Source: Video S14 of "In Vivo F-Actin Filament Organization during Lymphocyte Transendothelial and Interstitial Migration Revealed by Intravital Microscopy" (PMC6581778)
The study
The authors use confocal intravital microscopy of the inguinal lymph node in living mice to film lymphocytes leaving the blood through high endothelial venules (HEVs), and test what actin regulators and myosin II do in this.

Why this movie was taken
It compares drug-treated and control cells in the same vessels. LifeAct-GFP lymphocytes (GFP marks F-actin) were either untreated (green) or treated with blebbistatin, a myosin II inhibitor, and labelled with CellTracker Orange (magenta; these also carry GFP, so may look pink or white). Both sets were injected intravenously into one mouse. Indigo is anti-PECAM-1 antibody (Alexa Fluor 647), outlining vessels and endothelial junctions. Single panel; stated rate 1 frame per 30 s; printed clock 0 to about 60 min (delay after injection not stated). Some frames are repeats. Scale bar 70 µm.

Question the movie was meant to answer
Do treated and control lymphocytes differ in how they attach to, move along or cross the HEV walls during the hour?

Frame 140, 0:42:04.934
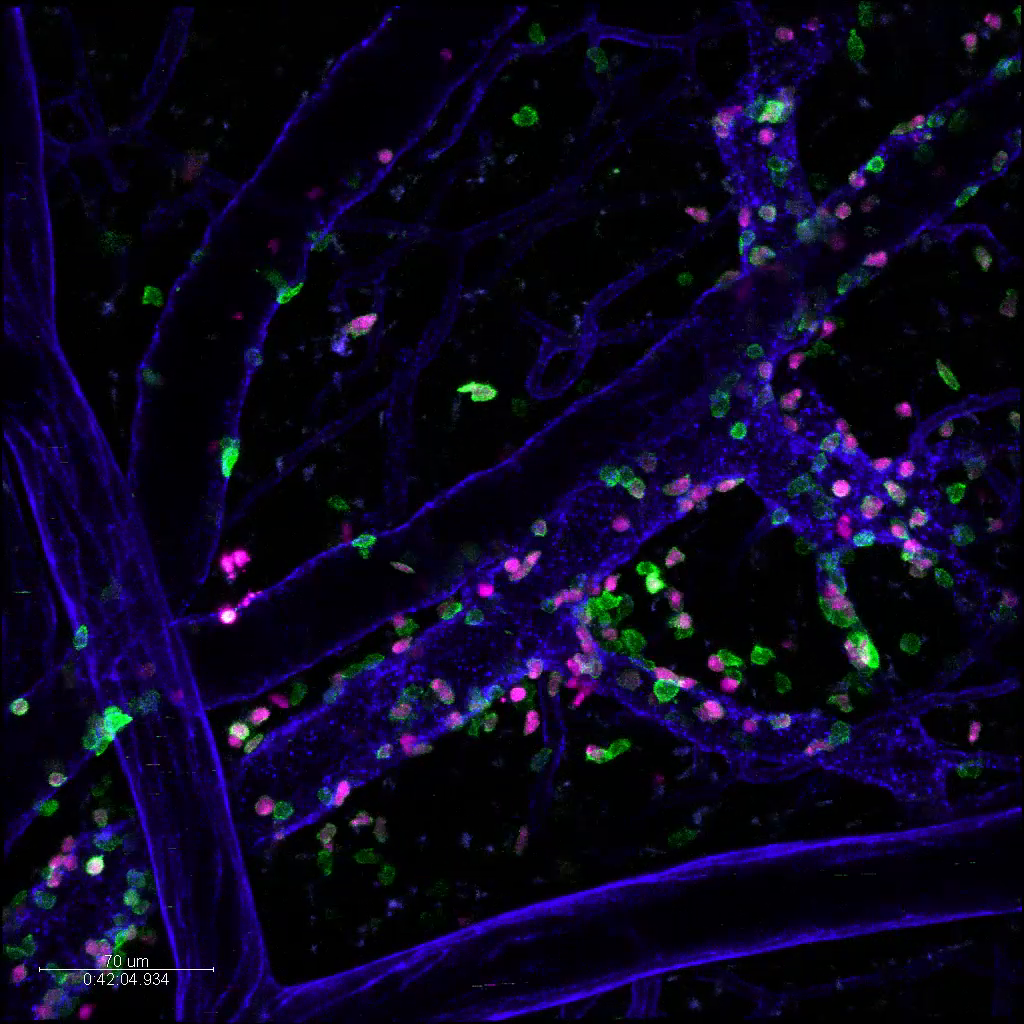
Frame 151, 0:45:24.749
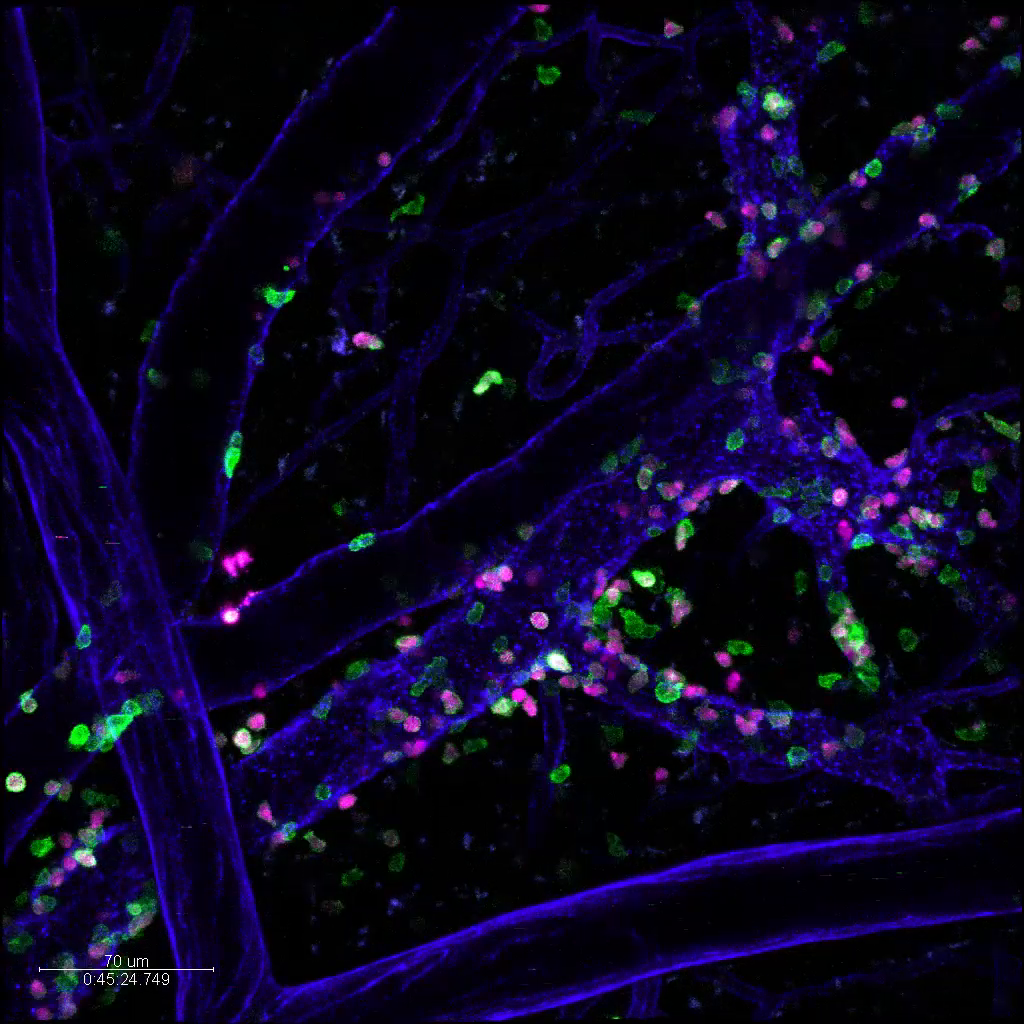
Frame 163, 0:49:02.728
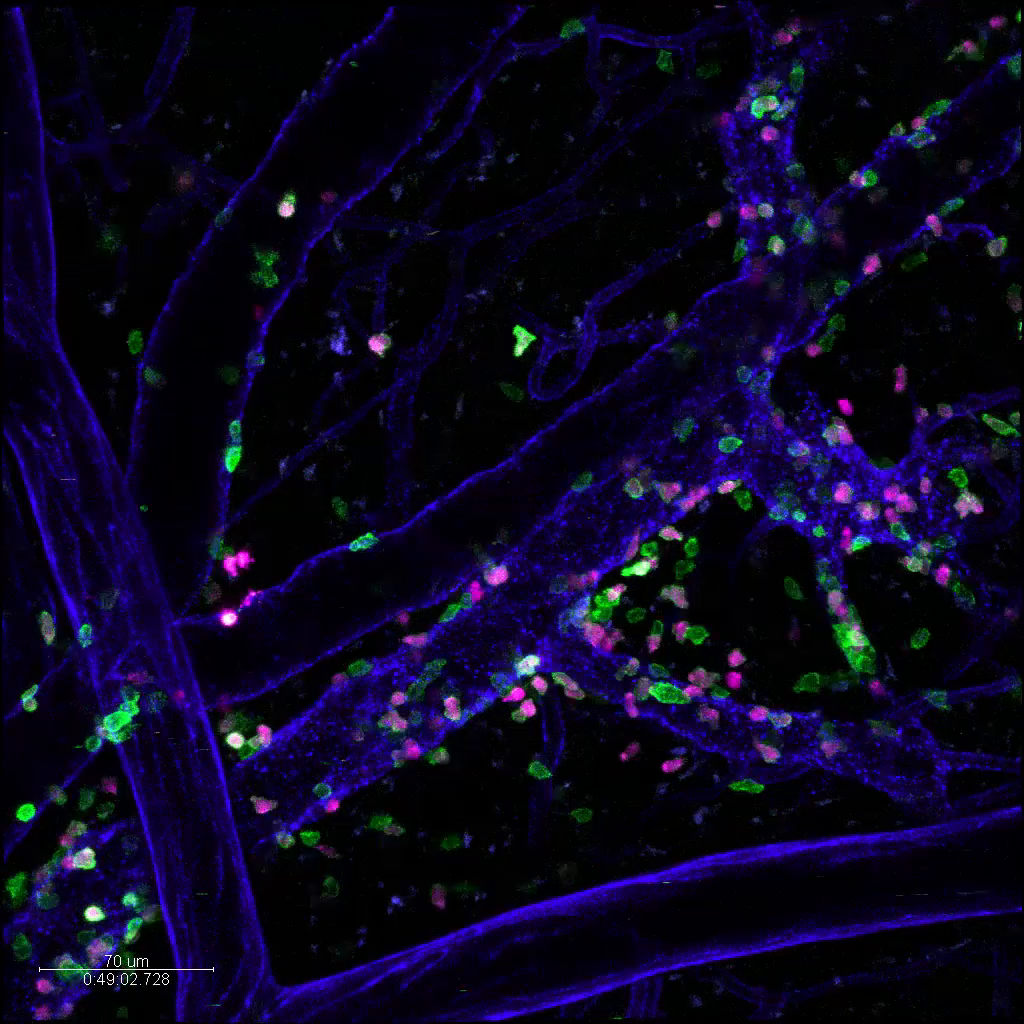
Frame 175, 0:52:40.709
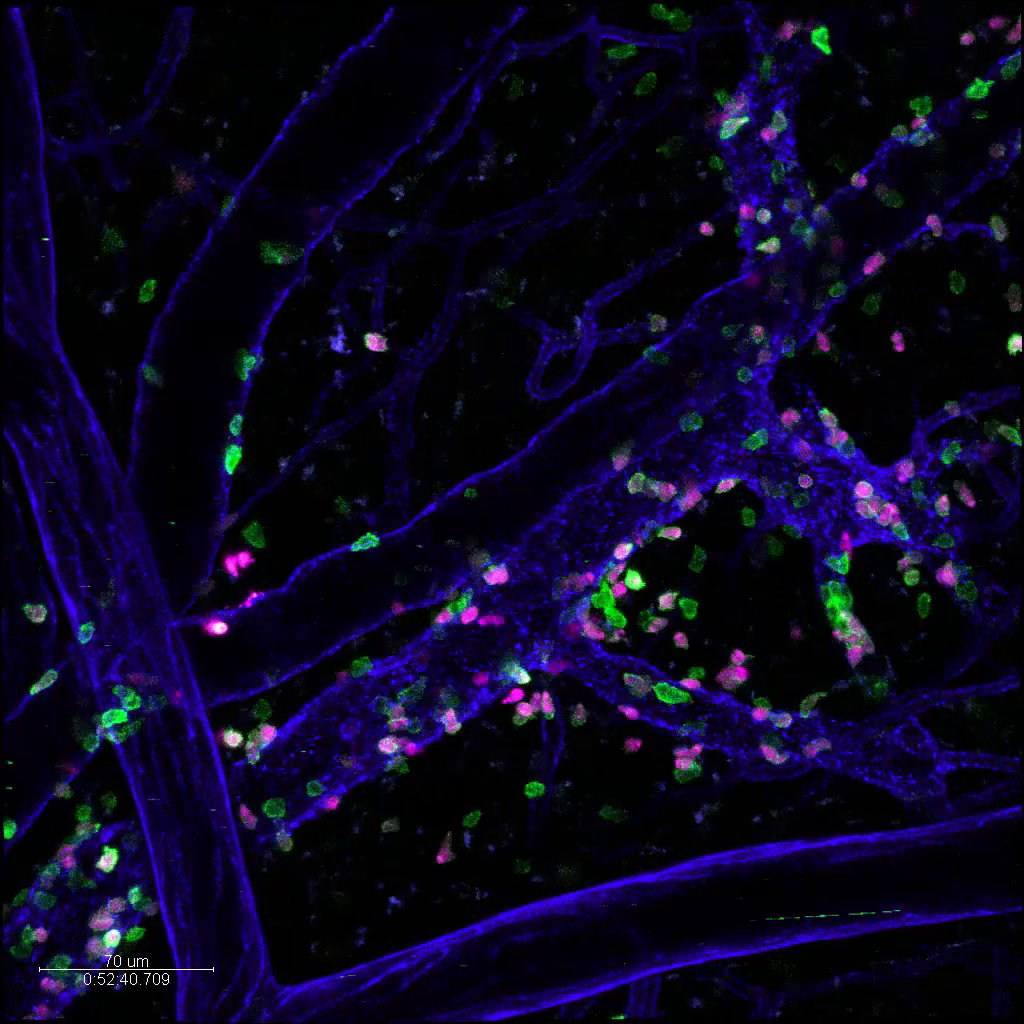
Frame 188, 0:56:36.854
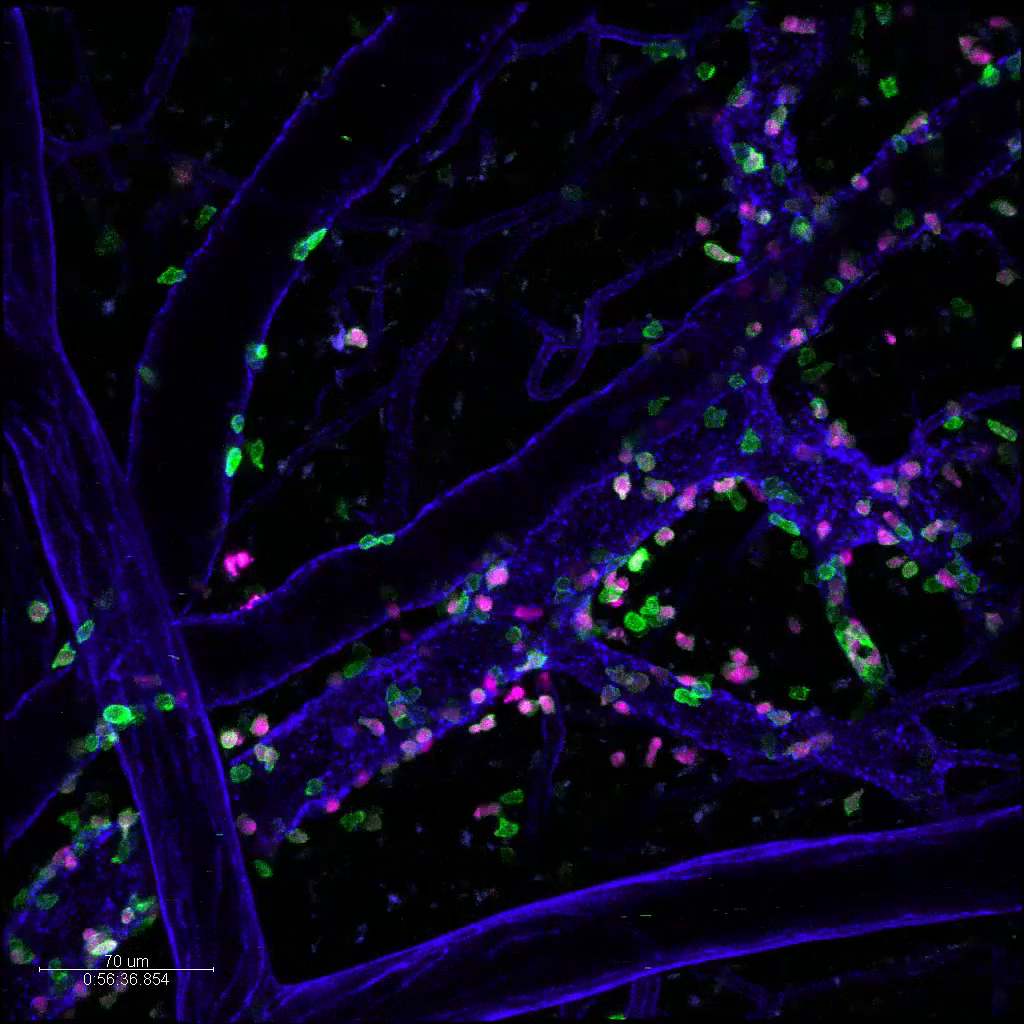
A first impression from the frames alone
Control lymphocytes build up as a single file leading to one permanently anchored control cell. Seen: one control cell holds its place for the whole movie. From about 40 min more control cells settle along the same wall, and by the end they form a spaced file leading to the anchored cell, with essentially no lasting treated cells in it. The notes report the accumulation but not its file-like arrangement. Established: bound leukocytes can capture others through selectin ligands, and activated endothelium gains adhesion molecules. Inference: anchored cells could seed further capture, or a strip of endothelium is becoming activated, perhaps by imaging. The control bias could mean that holding on a ligand-poor wall needs the drug's target, but dye fading and input ratio are not excluded.

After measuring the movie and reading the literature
Wall "file" is a snapshot of crawling cells
The row of untreated immune cells along one vessel wall at the end of the movie is there, but its five later members came separately, four of the five were last moving away from the stuck cell, and rolling cells passed the stuck cell without being caught, so nothing shows that it gathers others.

A bright control lymphocyte sits on the right wall of a smooth vessel above the HEV for the whole hour, and in the last frame five more control cells lie along the wall above it. The first reader saw a file leading to the anchored cell and suggested that attached cells capture others, or that a strip of endothelium becomes sticky.

What is seen: after drift correction the anchored cell moves 0.8 um in 60 min, and the five wall cells end about 16 to 128 um from it. Another green cell that the eye adds lies outside the wall line.

What is not: a settled queue forming from 40 min. Two of five members were there by about 27 min. Four of five last moved away from the anchored cell, one by 24 um in 13 min while overtaking another; one of these had earlier crawled the other way. The fifth rolled in near 57 min and stopped about 34 um upstream of its nearest neighbour. The member touching the anchored cell, the best candidate for capture, approached slowly and did not stop out of the flow.

Rolling chains in successive distinct frames show blood flowing towards the anchored cell. Of four rolling events looked at closely, three passed on, at least two directly beside the anchored cell, and one arrested. Distances from the anchored cell match random placement (P 0.20-0.38); the gaps are more even than random (P about 0.015), a result that goes against my reading but was chosen after the fact from one frame.

The absence of lasting treated cells is 0 of 5, with chance 0.01-0.12 depending on an assumed share. Treated cells did pause in this vessel for 4-15 min, and control detections rose across the field. Fading is unlikely for the four members with low red, and unsettled for the dim one. A myosin role is untested.

Rows of wall cells also appear in three of four other movies, without drug in mmc3 and with both colours in mmc14 and mmc17, by eye. The paper's adhesion counts are for HEVs and I found no mention of such files. Crawling against flow after arrest is known in vitro, and in this vessel control tracks go both ways, 4 up and 5 down.

I judge the file a snapshot of separately arriving, mostly crawling cells on a projected wall (about 80%). That projection makes the line is inferred, since no z data are available. Low interest.

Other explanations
1. Secondary capture seeded by the anchored cell (about 4%). For: the nearest member touches it. Against: that cell crawled in; 0 of 2 rollers seen beside the anchored cell was held; no clustering beyond random; the one arrest was far upstream. Selectin block not testable.
2. A wall strip becoming more adhesive (about 12% as contributor). For: more bright wall cells in the last 20 min and one new arrest. Against: green right-wall detections were 4 at the start, 1-5 between and 4 at 58 min, no clear rise; a cell held on the opposite wall from 9 to 40 min. ICAM-1/VCAM-1 not testable.
3. Myosin II needed to hold on this wall (about 20% as contributor to the colour bias; untested). For: no treated cell clearly stays in the upper file; Figure 6A has fewer adherent blebbistatin cells at 30 min. Against: treated cells held 4-15 min here; the published gap is not marked significant at 60 or 90 min; n=5; drug identity inferred from file order.
4. Faded treated cells posing as controls (about 4%). For: red falls. Against: 4 of 5 members plus others have low R/G (neighbour 0.25, three bright ones 0.11-0.14) while HEV cells still read red. The dim fifth (R/G 0.60) is not settled.
5. Upstream crawling as a shared behaviour (about 15%). For: 4 of 5 members last moved against flow. Against: all control tracks in the vessel give 4 up, 5 down by more than 4 um, mean -0.1 um (22 tracks, with fragments).

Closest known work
PMC6581778 (opened): source of the movie; reports adhesion, rolling and crawling on HEVs; no file or smooth-vessel analysis found. PMC6527389 (opened, passages): nearest result on movement: CD4 T cells arrested on ICAM-1 crawl against flow, and on activated HUVEC first upstream, then at random. Same: crawling after arrest, not only downstream. Differs: in vitro, activated endothelium, no files. PMC10651737 (opened, passages): review of upstream migration. PMC9715433 (search abstract only): T and B cells crawl in a perivascular channel of HEVs. PMC5437312 (search abstract only): L-selectin/PSGL-1 bonds between leukocytes, the basis of secondary capture. Nothing is left that I would call new.

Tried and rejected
Seeding by distance to the anchored cell (P 0.20-0.38). Even spacing as a signature (P about 0.015, post hoc, last frame only). Capture of rollers at the anchored cell (0 of 2 beside it). Upstream bias as a population effect (4 up, 5 down). Automatic colour counts near the wall: PECAM leaks into red and makes false static 'treated' tracks (R about 16, G about 1), so its totals were not used. Not possible: inside/outside the lumen without z; dye swap, vehicle, antibody block.

